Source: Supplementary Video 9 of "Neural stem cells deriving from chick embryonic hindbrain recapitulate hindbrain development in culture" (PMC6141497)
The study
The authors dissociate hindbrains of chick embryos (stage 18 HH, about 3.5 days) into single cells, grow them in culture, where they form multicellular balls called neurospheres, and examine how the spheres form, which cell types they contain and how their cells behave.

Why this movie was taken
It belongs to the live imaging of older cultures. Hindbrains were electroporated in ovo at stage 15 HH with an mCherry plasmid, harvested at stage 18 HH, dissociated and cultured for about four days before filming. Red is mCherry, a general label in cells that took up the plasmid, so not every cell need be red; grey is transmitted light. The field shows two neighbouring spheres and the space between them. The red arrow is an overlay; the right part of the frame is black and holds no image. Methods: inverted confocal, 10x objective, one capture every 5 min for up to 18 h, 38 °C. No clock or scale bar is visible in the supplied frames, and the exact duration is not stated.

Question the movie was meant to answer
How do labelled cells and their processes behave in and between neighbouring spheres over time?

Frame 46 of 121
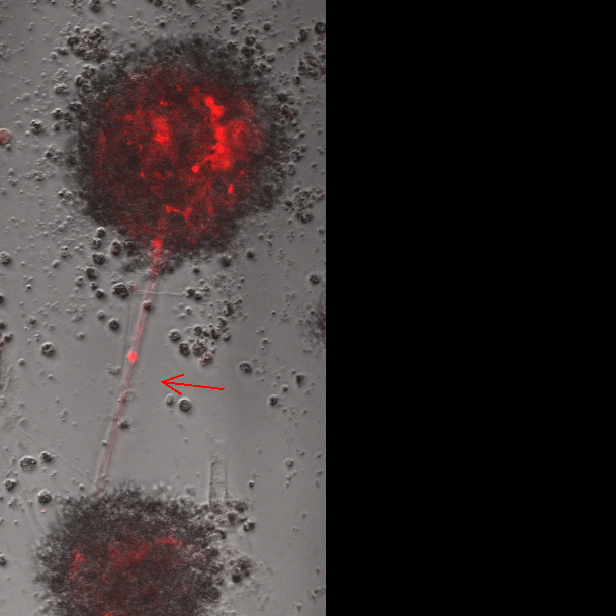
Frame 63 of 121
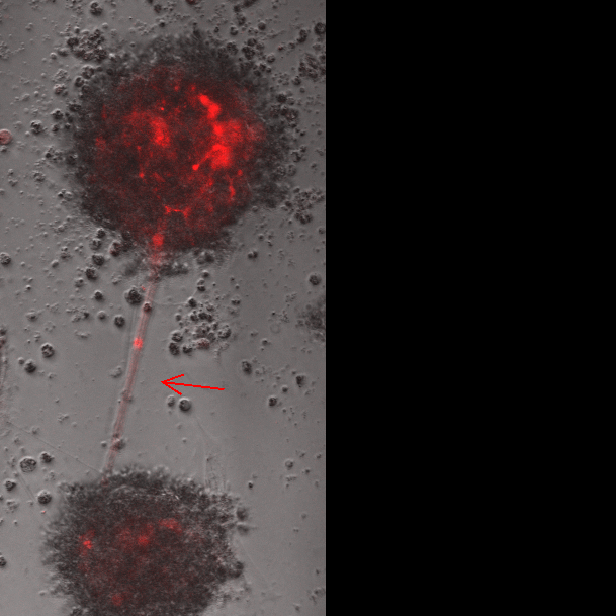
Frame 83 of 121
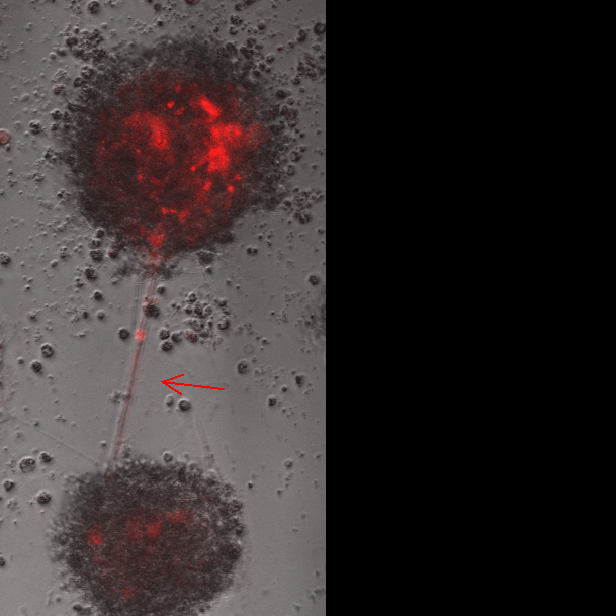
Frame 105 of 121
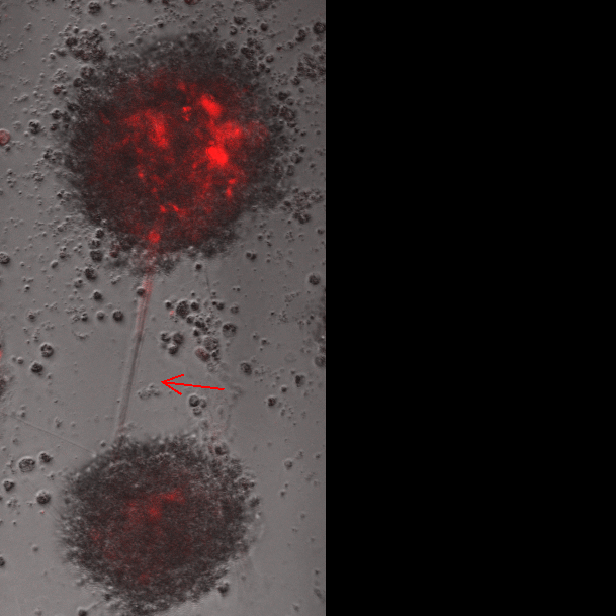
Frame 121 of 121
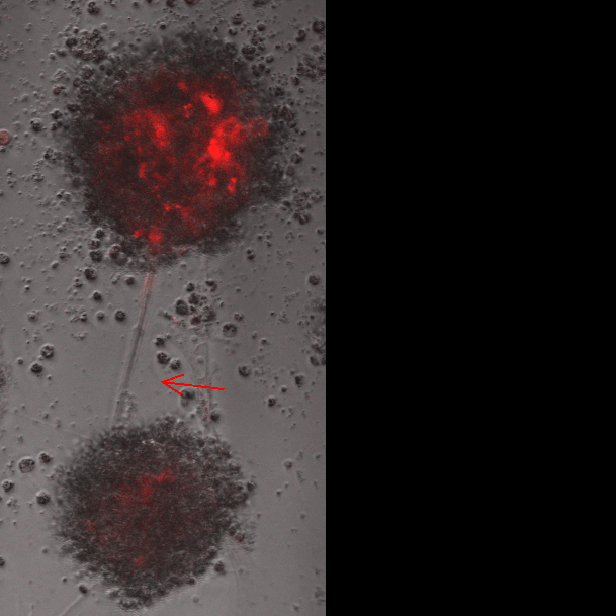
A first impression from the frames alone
Labelled axons lose label from a mid-cable gap, leaving a sharp-ended stump and a remnant at the far base. Seen: a dark gap opens between the body and the less-labelled sphere. Label briefly remains near that sphere's margin (frames 90-97), while the body dissolves into a brightened stretch ending abruptly near its last position. The cable stays straight in transmitted light. Uniform bleaching would not start as a local gap. Inference: the labelled axons broke or leaked mid-cable after hours of pulling, and both ends drew back or emptied. Progressive degeneration of severed axons is known elsewhere.

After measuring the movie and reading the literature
Labelled inter-sphere cable beads, goes dark, leaves stump
In the one filmed cable joining two balls of cultured chick hindbrain cells, the fluorescent label on one side of a bright body breaks into beads and largely disappears, while the body deflates and label builds up on its other side, which resembles ordinary nerve-fibre degeneration more than the arrival of a migrating cell that the paper describes.

This is one event in one cable. No other opened movie has a labelled cable (0 of 5), and the tests that would settle the mechanism, a membrane label, nuclear marker, calcium sensor and z-stack, cannot be run on this file.

What is seen is clear. The cable joining two hindbrain spheres carries mCherry and one bright body. Below the body the label fades slowly for 80 frames, then from about frame 84 roughly twenty times faster. It breaks into beads as it goes: both relative and absolute ripple rise well above noise. Half the label is gone by frame 86 in the middle of the gap and only by 98 in a last bead near the lower sphere. The order is uneven, with no single wave. The first reader's gap and remnant are real.

The body then deflates between frames 87 and 97. Its region loses 419 units while the cable above gains 404. Some of that gain is a second swelling, present beforehand, that brightens and drifts up, and the total over a wider window falls 13%. So transfer of label to the surviving side is likely but not proven, and inflow from the upper sphere is possible. The label ends at a transmitted-light node about 12 pixels below the body's own. The body's node disappears with it; the lower one remains. The stump does not retract from that node.

Bleaching does not explain this: the upper sphere and anchor spot barely change, and the lower sphere loses about 10%. Focus is steady where loss is strongest, though contrast falls about 20% near the far base, so a z-stack is still wanted.

The best reading is ordinary local degeneration of nerve processes. Membrane failure and axon identity are inferred. Pulling as the cause is unsupported, because the spheres approach each other. A cell that flattened or moved on, or processes withdrawn into the upper sphere, remain live rivals.

Degeneration of this kind is well known after injury. Nearest is PMC7508847, where spheroids rupture and release contents; PMC11581001 shows spheroids fading in place, and PMC8612704, PMC3780720 and PMC549193 cover permeabilisation, uneven fragmentation and sharp boundaries. What is left as new is small: an event with no imposed injury between chick spheres.

The practical point is for the source paper. It describes a cell migrating along the cable and arrows the upper margin at 8 h. By then the body has dissolved, and a red spot near that margin was there from frame 1. This movie does not show an intact cell arriving; whether the body was a cell is untested.

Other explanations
1. A cell, as the authors say, that flattened, died or moved on, its trailing process fragmenting first: about 18%. For: the body and its transmitted-light node vanish together, the fading peak moves up from y 332 to about 319, and label gathers above. Against: no intact body travels up; the label joins a swelling already there. No nuclear marker.
2. Labelled processes pulled back into the upper sphere within the cable: about 13%. For: label shifts upward and the total above y 262 falls 13%, which could be entry into the sphere. Against: the lower stretch beads in place and its loss is not matched by a gain above; the edge stays at a node.
3. Focus or z-shift of the labelled strands alone: about 5%. For: contrast falls about 20% at y 405-425. Against: it is steady at y 355-385, where loss is strongest; beads and a sharp edge are not expected. A z-stack is needed.
4. Bleaching, display change or splice: about 2%. The loss is local and abrupt while the upper sphere and anchor spot change by 3-4% and the lower sphere by about 10%.

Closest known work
Nearest: PMC7508847 (opened): injured mouse sympathetic axons form spheroids that rupture and release contents before breakdown. Same: beads, then loss of contents. Differs: deliberate injury, rupture shown with dextran.
PMC11581001 (preprint, opened): spheroids shrink, break down or vanish uniformly; in vitro about 95% vanish uniformly. Same: beads fade in place. Differs: injury.
PMC8612704 (opened): calcium influx and membrane permeabilisation before axon fragmentation.
PMC3780720 (opened): zebrafish axons bead, then fragment synchronously, in jumps or from the distal end.
PMC549193 (opened): sharp boundary between intact and fragmented parts of one axon.
PMC5478281 (not opened, search result only): tension in axon bundles.
Left as new: one event of this kind with no imposed injury, in a cable between chick hindbrain spheres, beside a body whose label seems to move to the surviving side.

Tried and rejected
Bleaching, display change and splicing. Sideways smearing of label: wider bands give the same totals. Retracting stump: the edge stays at a node. Uptake by the lower sphere: its red does not rise. Pulling apart: the gap shortens. My earlier claim that the edge sits at the body's own persisting node was wrong: a check shows two nodes, and the body's vanishes. My earlier claim of a clean upward pulse at constant total was too strong (-13% in the wider window). Bead CV for frames 3-59 is unusable because the bright body and its skirt lie in the window.

